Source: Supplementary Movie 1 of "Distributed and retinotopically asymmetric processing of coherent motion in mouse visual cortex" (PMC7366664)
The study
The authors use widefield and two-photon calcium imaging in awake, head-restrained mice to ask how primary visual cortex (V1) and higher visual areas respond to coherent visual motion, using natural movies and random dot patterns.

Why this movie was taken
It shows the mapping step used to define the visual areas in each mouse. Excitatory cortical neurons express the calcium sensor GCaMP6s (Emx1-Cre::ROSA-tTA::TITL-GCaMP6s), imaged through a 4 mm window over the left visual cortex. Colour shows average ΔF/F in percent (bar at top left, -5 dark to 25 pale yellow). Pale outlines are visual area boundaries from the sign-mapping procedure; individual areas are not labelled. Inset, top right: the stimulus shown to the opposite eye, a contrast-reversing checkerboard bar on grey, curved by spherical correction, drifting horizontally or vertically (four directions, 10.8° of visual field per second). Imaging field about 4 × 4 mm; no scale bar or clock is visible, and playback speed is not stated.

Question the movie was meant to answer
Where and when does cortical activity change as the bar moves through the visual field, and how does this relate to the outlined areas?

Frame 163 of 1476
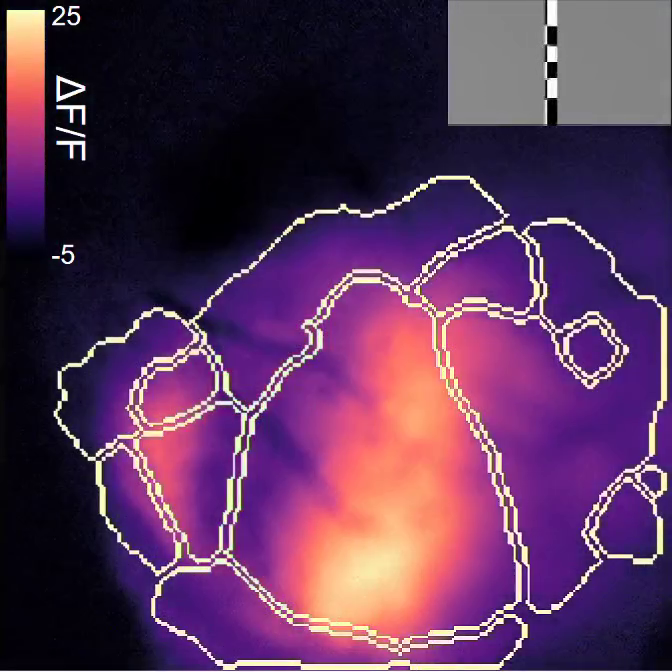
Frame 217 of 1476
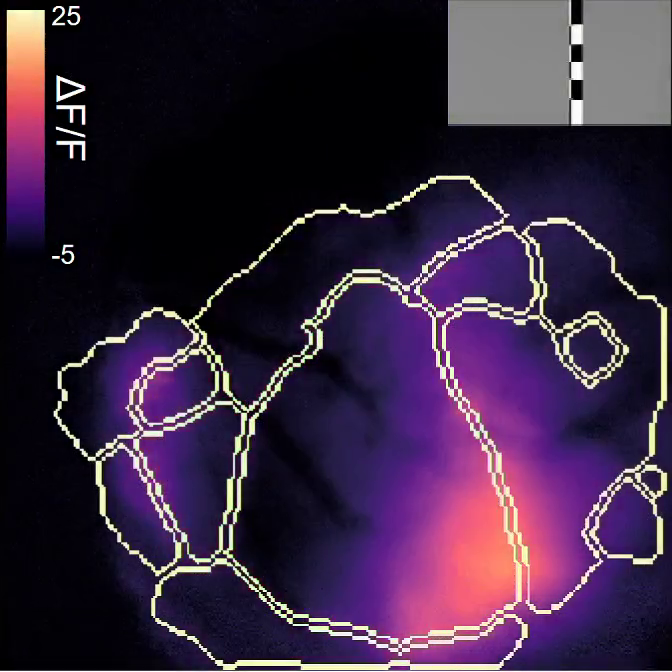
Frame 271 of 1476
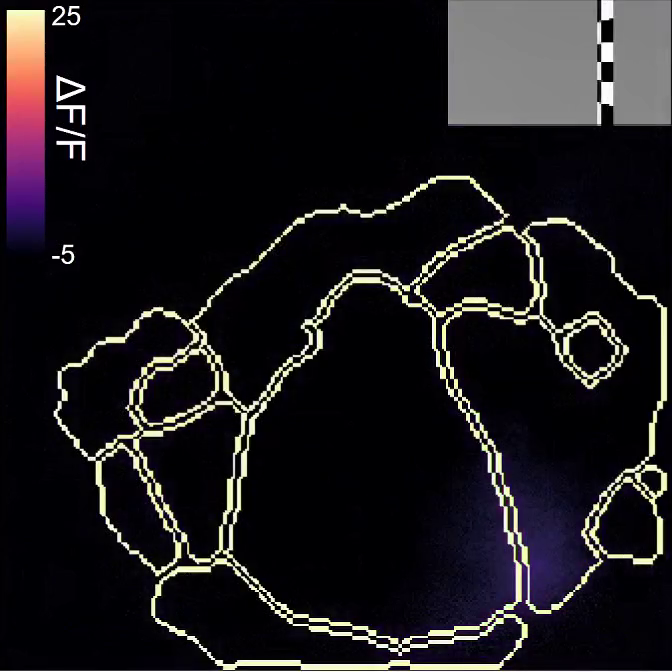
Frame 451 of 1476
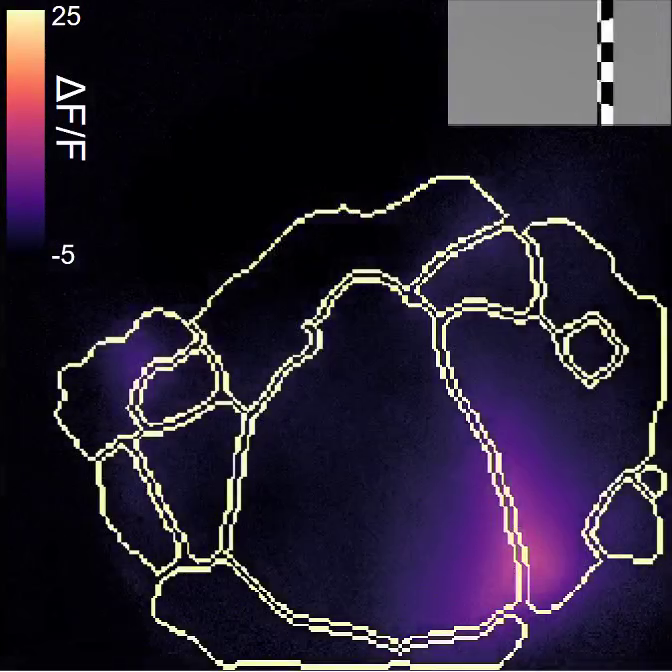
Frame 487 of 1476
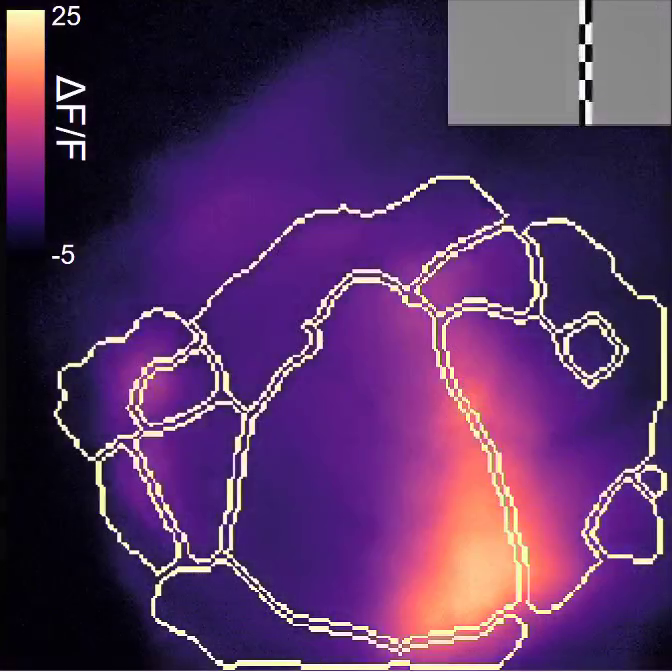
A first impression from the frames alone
Vessel-like streaks darken about 80-110 frames after each sweep's response starts, not when the band first covers them. Lateral V1 is bright at frames 56-83 with almost no streaks. The same cortex shows faint streaks at 111 and clear ones at 138-221, even after the band has left. In sweep 2 the cortical response starts near 441, streaks are absent at 487-496 and clear at 551-578. In sweep 3 it starts near 757-771, and streaks are clear at 881-964. Static vessel shadows should appear whenever bright cortex lies beneath them. A repeated delay suggests a blood-volume response (functional hyperaemia) recorded in the uncorrected calcium signal. In sweep 2 the streaks reach RL and V1 together, so the dilation may be regional rather than following the band. Haemoglobin absorption of GFP-band light is established; the vascular reading here is inference.

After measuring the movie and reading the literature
Thin vessels darken late in calcium movie
In a movie of one mouse's visual cortex lighting up as a bar crosses the screen, dark lines over thin surface vessels deepen after the activity starts in three of four sweeps, which suggests that blood-vessel responses leak into the uncorrected calcium signal.

As a bar crosses the mouse's view, activity sweeps over visual cortex, and thin dark lines appear in the bright tissue. Are they fixed shadows, or do they change?

The decisive tests, raw fluorescence, a reflectance channel and vessel diameter, cannot be run on this movie. One of the four sweeps also shows no average delay. The vascular cause is therefore inferred, from one mouse.

What is seen is a change. After recovering delta-F/F from the colours, the lines sit in the same places in 4 of 4 sweeps. In lateral V1 one line deepens from 1.1% to 2.6% below its flanks during sweep 1. At equal brightness, contrast is larger while the response falls than while it rises in sweeps 1, 3 and 4 (0.84, 0.79, 0.75%), but not in sweep 2 (-0.23, within the range of 143 sham lines). Lag was positive in 149 of 200 block-sweeps, with medians of 66, 6, 28.5 and 21 frames. A fixed 80-110-frame delay does not fit, and the early lines are faint, not absent.

Fig. 1b's raw image overlays the movie without adjustment. Six of eight streaks lie on two thin vessels entering laterally, whose darkening lags in 4 of 4 and 3 of 4 sweeps; the upper part of the thickest vessel, a probable vein, leaves almost no mark. Fixed shadows or motion should mark it most. But two streaks lie on probable veins, so the effect is not purely arterial, or my labels, made by eye after seeing the streaks, are wrong. Vessels that take up more blood after activity fit best, at about 85%.

The missing delay in sweep 2 may mean that vessels respond to activity over a region. V1-wide activity predicted darkening better than local activity in 5 of 8 streaks, clearly in two. This is only suggestive.

Methods give one blue excitation band and no vascular correction. The authors mention haemodynamic vessel artefacts and average over mice to reduce them, but none of the figures viewed shows their timing. The phenomenon is well known: uncorrected GCaMP maps dominated by haemodynamic darkening (PMC5003860), GFP controls in V1 (PMC12119086) and dilation spreading along arteries in visual cortex (PMC12337775).

So this is an ordinary artefact, correctly suspected, with its timing overstated. What remains open is whether a delay that differs between opposite sweeps biases maps made by subtracting them; that needs raw data from several mice.

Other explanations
1. Static vessel shadow: about 5%. A static multiplicative shadow cancels in delta-F/F; additive glare gives contrast that follows the flank without lag. The instantaneous-local model predicts worse in 8 of 8 streaks (R2 0.16-0.58; delayed local 0.37-0.83), and the upper part of the thickest vessel is nearly invisible. For it: sweep 2 shows no average lag, and faint early streaks may be static.
2. Retinotopic offset between streak and flanks: about 4%. Flanks were averaged from both sides; an offset should reverse sign between opposing sweeps. Sweeps 3 and 4 are both positive. Sweeps 1 and 2 differ (+0.84, -0.23), so it may contribute in azimuth.
3. Brain motion: about 3%. It predicts paired bright and dark edges and most effect on the thickest vessel; neither was seen. Displacement was not measured, and detrending of the profiles could hide part of a bright edge.
4. Clipping or colour scale: about 1%. Matched-level comparisons lie away from both limits and pseudo-streaks show no lag; decay and sweep 4 half-rises are affected.
5. Oxygenation change without dilation: about 2%. Not separable here.

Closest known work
Nearest: PMC5003860 (passages opened). Wide-field GCaMP with reflectance in awake mice; Fig. 7a's uncorrected map 1.7 s after whisker stimulus onset is "dominated by negative contrast corresponding to the haemodynamic response", with minor vessel artefacts after correction. It says darker vessels in ratio images are dilations and veins are expected to dilate little. Same mechanism; differs in area, stimulus and a separate reflectance channel.
PMC12337775 (opened): awake visual cortex, 4 mm window, GCaMP mapping plus 530 nm total haemoglobin, vasodilation spreading along arteries away from the active site. Covers the regional reading; focal and full-screen stimuli, not sweeping bars.
PMC12119086 (opened): GFP controls in V1 change with gratings and locomotion and correlate with vessel dilation; no retinotopic sweep.
PMC7481125 (opened): awake pial arteries dilate maximally 1.3-2 s after a 0.3 s whisker stimulus, spreading at 1.15 mm/s.
PMC11002944 (opened): vessel patterns in uncorrected GCaMP6s maps of mouse visual cortex, reduced by correction.
Left as new: only the sweep-direction dependence of the lag, in one mouse.

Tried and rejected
Playback speed from checkerboard reversal: undersampled at every third frame. Cross-correlation lags alone: biased by floor clipping. Vessel width as a measure of dilation: too coarse; width 8-10.5 half-resolution pixels with no trend. Recovery time: truncated at -5%. Fixed 80-110-frame delay: not supported. Streaks confined to thin vessels: not supported, 2 of 8 lie on probable veins. A thin side branch (labelled V5) gave an inconsistent lag, 1.09, -0.73, -0.05, -0.01, and the branch V3 -0.23, 0.59, 0.55, -0.06. Clean local-versus-regional separation: mixed. Two searches for particular GCaMP-correction papers did not return them.

